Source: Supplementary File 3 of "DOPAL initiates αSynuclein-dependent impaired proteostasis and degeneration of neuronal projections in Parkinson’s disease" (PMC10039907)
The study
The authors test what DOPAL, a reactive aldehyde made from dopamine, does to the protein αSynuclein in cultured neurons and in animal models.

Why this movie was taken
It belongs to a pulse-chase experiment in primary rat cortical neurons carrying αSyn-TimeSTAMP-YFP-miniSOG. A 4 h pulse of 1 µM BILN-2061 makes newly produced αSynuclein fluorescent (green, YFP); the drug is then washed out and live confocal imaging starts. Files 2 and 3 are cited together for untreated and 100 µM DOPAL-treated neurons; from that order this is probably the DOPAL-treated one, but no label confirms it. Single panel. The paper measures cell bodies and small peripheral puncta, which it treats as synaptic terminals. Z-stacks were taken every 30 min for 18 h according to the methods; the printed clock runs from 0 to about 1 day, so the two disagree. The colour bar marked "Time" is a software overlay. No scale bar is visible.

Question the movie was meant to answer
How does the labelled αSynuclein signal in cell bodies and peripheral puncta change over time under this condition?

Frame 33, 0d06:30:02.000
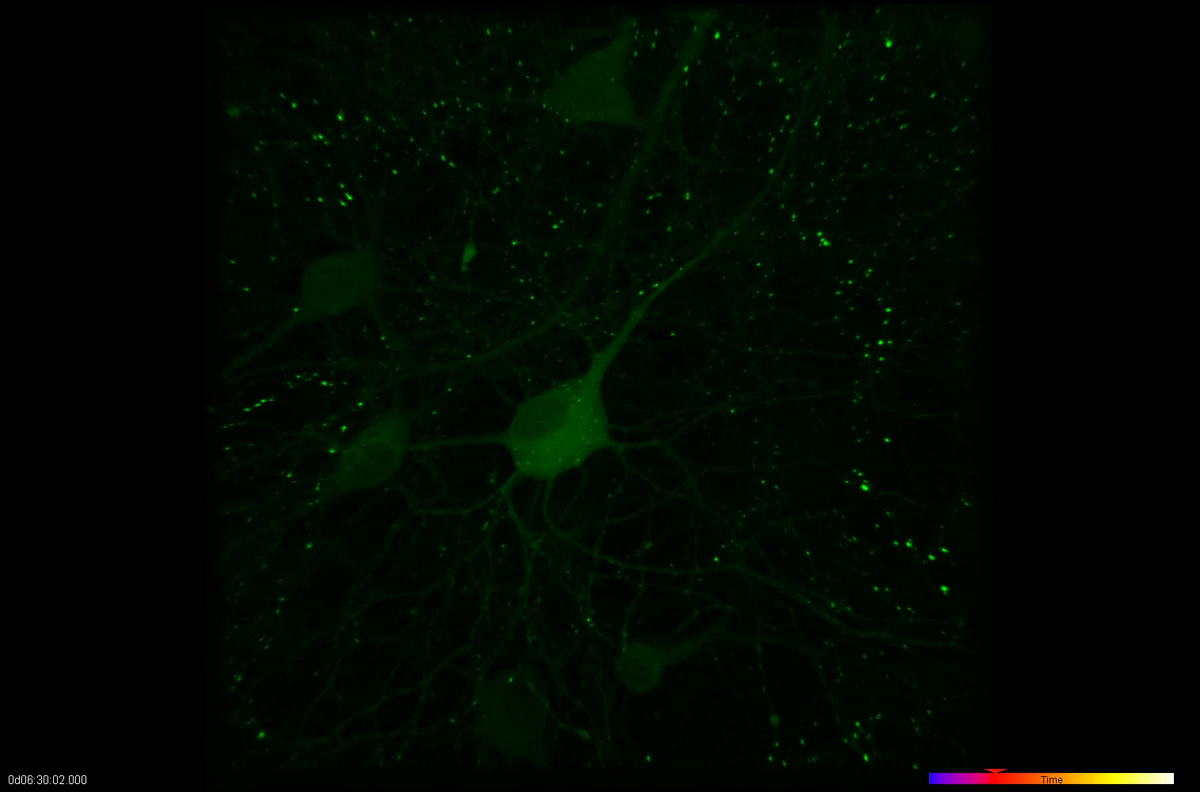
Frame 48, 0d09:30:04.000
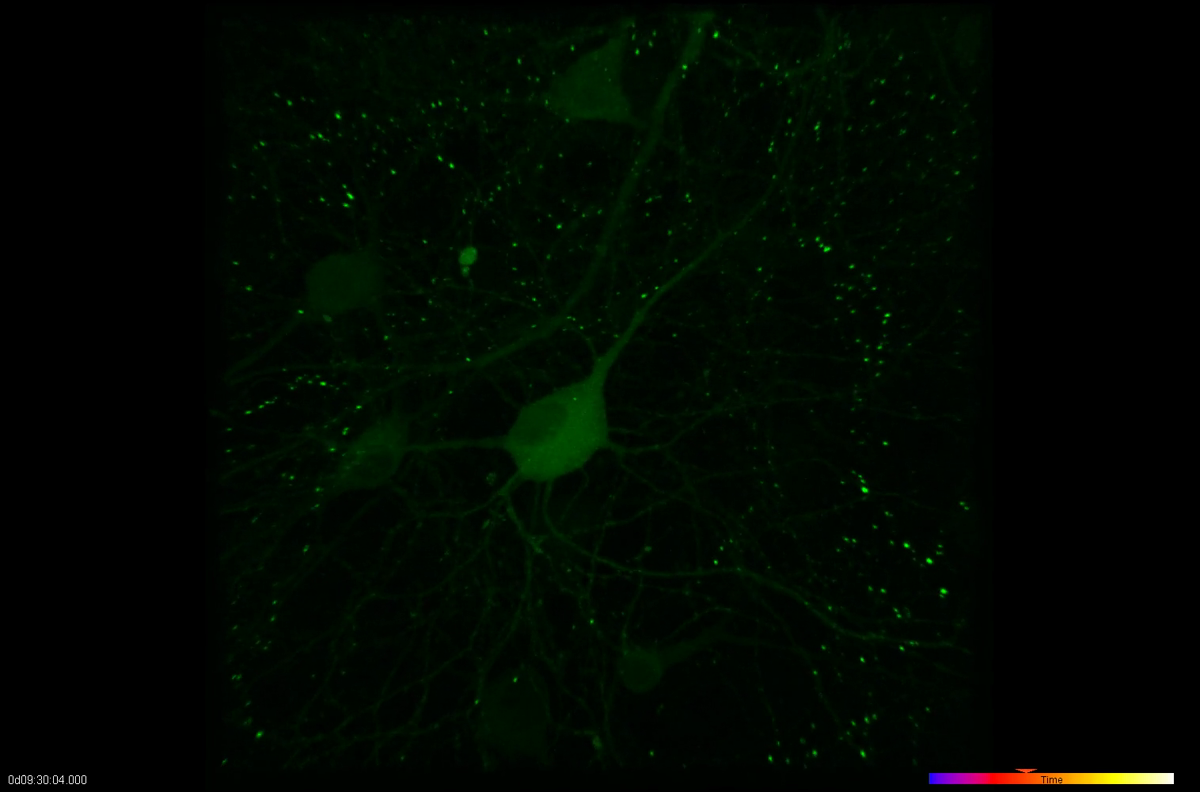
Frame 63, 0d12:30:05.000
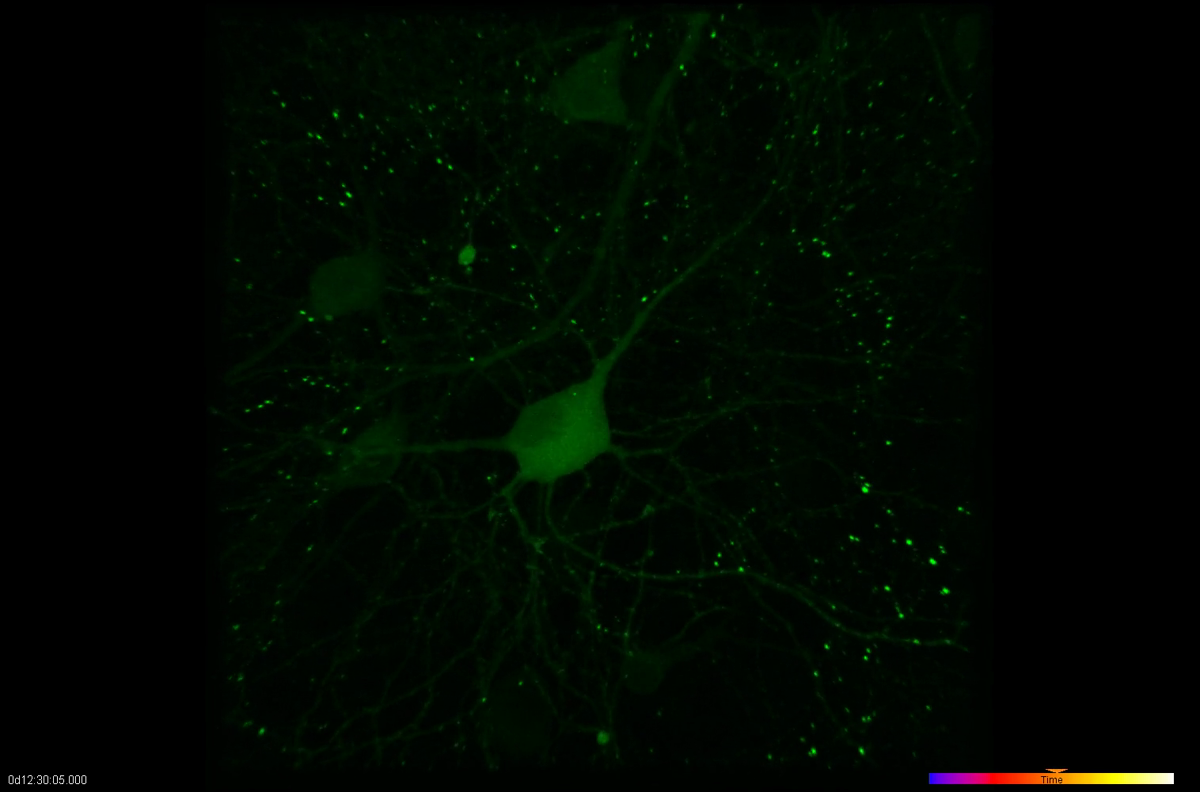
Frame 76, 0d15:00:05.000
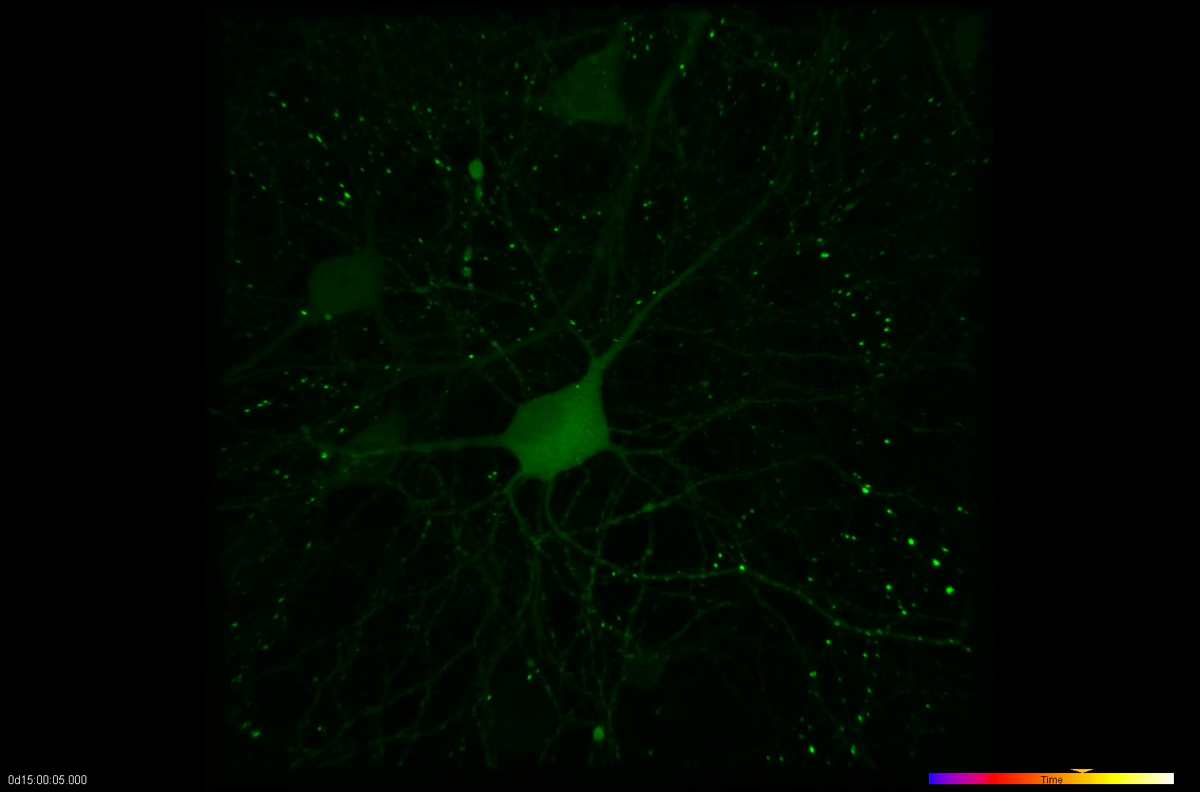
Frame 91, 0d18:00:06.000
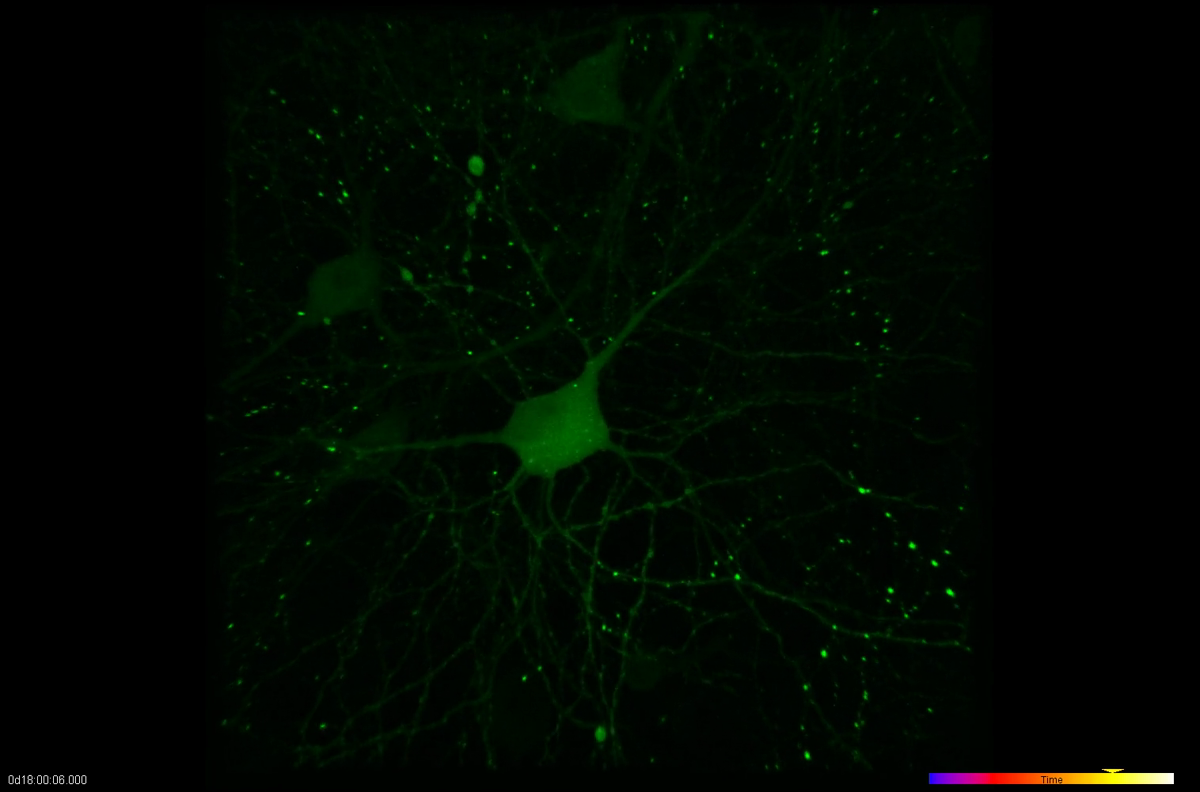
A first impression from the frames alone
A labelled swelling shuttles along one neurite, and a second body later condenses near its first stopping place. Seen in frames: a soft-edged body sits at an upper station from 5 to 6 h, moves to a lower station by 6.5 h and stays there, enlarging, until about 12.5 h. It then stretches back along the same line and re-forms above the first station by 15 h. At about 21 h the beads beneath it give way to a second rounded body, close to the 5-6 h station. Inference: the neurite may have preferred places where cytoplasm collects, such as branch points, adhesion sites or cytoskeletal blocks, and αSynuclein would report where axoplasm pools. A static aggregate does not explain reversal and reuse of sites. The site match was judged by eye and allows for only small field drift.

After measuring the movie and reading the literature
ΑSynuclein-filled swelling moves both ways along one neurite
In one nerve fibre of a neuron culture treated with DOPAL, a blob of fluorescent αSynuclein a few micrometres wide shifted down the fibre, grew for hours, drained back up as a string of beads and re-formed higher up, and later a second blob formed close to where the first had paused.

Three tests that would settle the mechanism could not be run: z-planes, a membrane or inert fill, and sampling faster than 30 min. What follows concerns one neurite in one of four movies.

The movement is there. The file holds 49 real time points. After registration, a rounded body sits at y 206-209 from 5 to 6 h, then at y 256-259 from 6.5 to 13 h. It draws out into a column and beads; by 15 h a rounded body stands at y 174, settling at 161-168. From 21 h a second body is rounded at y 208-210, within about 5 px of the first stop after drift correction, though that registration correlates only at 0.38. By the printed scale bar, bodies are roughly 3-5 µm wide.

What moves behaves like deformable content. Over 13-14.5 h the lower box falls from 18.7k to 9.6k while the stretch above gains about as much, the sum staying at 26-28k; at 20-21 h the upper body loses 5.9k as the second-body site gains 4.6k. Against this, the sum rises 32% at the 6-6.5 h step and 39% over 14.5-17 h, so signal also arrives from elsewhere. A faint spindle was near the lower station before the first step, so that step may be deflation and inflation. The column at 13.5 h argues for real transfer on the return. A solid aggregate or migrating cell would not thin, leave beads and split; a growth cone or retraction bulb fits poorly, and projection overlap stays open.

Preferred stations are not established. One of three later stops matches the first, about a 21% chance at random, and a bead had sat there since 15.5 h.

Elsewhere in this field one bottom-edge body also formed and emptied. Reversal was seen in none of the other three movies; by eye the untreated and nocodazole fields had no comparable body, while nocodazole plus DOPAL had one rounded body that became a moving tadpole. With one field each, DOPAL cannot be credited.

The paper prints this field in Fig. 2c, with the body as an unmarked spot in different places at 12 and 18 h; its text measures cell bodies and synaptic puncta only. Supplementary pages were searched by words, not viewed. Travelling pearls and focal inflation and deflation are already described in zebrafish axons, and αSynuclein varicosities too. This is one long-lasting example of a known kind, and a caution that a bright αSynuclein body in a snapshot may be temporary.

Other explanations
1. Local inflation and deflation at fixed varicosities with no travelling body. About 40% for the 6-6.5 h step alone, about 10% for 13-15 h. For: faint spindle at the lower station before the step, beads left at stations, sum not conserved at 6-6.5 h. Against: the continuous bright column at 13.5 h with a steady sum. It still implies material moving along the fibre, so it overlaps with the best reading.

2. Growth cone, growth-cone-like actin wave or retraction bulb. About 12%. For: size, and the tadpole shape in File 5. Against: thread beyond the body in the pictures (weak in profiles), still for 6.5 h, then reversal; actin waves in the paper opened ran from cell body to tip in 2-day neurons.

3. Different neurites crossing in projection. About 10%; untested, as z-planes are missing. For: crossing fibres near y=200. Against: the chain lights up as one line at 13.5-14.5 h.

4. Migrating small cell. About 3%. Against: it thins to a column, leaves beads and ends as two bodies.

5. Solid static αSynuclein aggregate. About 3%. Against: it deforms, drains and splits.

6. Drift, saturation or repeated frames as the cause. Under 3%: the 48 px step dwarfs the few px of drift and neighbouring puncta stay put. Focus change cannot be tested separately in a projection but would not move a body along a line.

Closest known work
Nearest: PMC11661087 (opened, passages). Time-lapse of zebrafish touch axons describes travelling pearls, focal inflation and deflation, and constriction points that can recur, over minutes. Same: moving and reversible swellings in a continuous axon. Left as new: 1 example in cultured rat cortical neurons carrying labelled αSynuclein under DOPAL, with filling over hours and reversal.

PMC4007408 (opened, passages): αSynuclein-expressing zebrafish sensory axons develop focal varicosities and beading, imaged every 20 min. Differs: treated as dystrophy before death; no travel or return in the passages read.

PMC11581001 (opened, passages): injury spheroids shrink, break down or fade. Differs: injured axons; no re-forming elsewhere on the axon in the passages read.

PMC7886671 (opened, passages): review of rapid, partly reversible varicosities under mechanical stress. Differs: fluid-puff stimulus; no travel in the passages read.

PMC4642265 (opened, passages): extracellular αSynuclein slows actin waves in 2-day neurons. Differs: waves to the tip, very young neurons.

PMC4650722 (search listing only, not opened): αSynuclein overexpression changes neurite form and transport.

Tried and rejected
A fixed-threshold detector for large bodies was unusable for counts: it fired on dendrites and cell edges in all 4 movies. A colour-by-time map of transient large bodies plus inspection replaced it; it recovers the known body but is not a count. A strict conservation claim was rejected, since the sum rises at 6-6.5 h and over 14.5-17 h. Box sums also catch neighbouring puncta (about 3k baseline in the upper-stop box). Preferred stations as an established result was rejected (1 of 3 stops, chance about 21%). Drift and saturation were tested and rejected as causes. Fibre continuity below the lower station rests mainly on the pictures. Could not be run: z-plane check, membrane or inert-fill control, fast sampling, replicate fields. No tool calls remain for viewing the supplementary PDF pages.

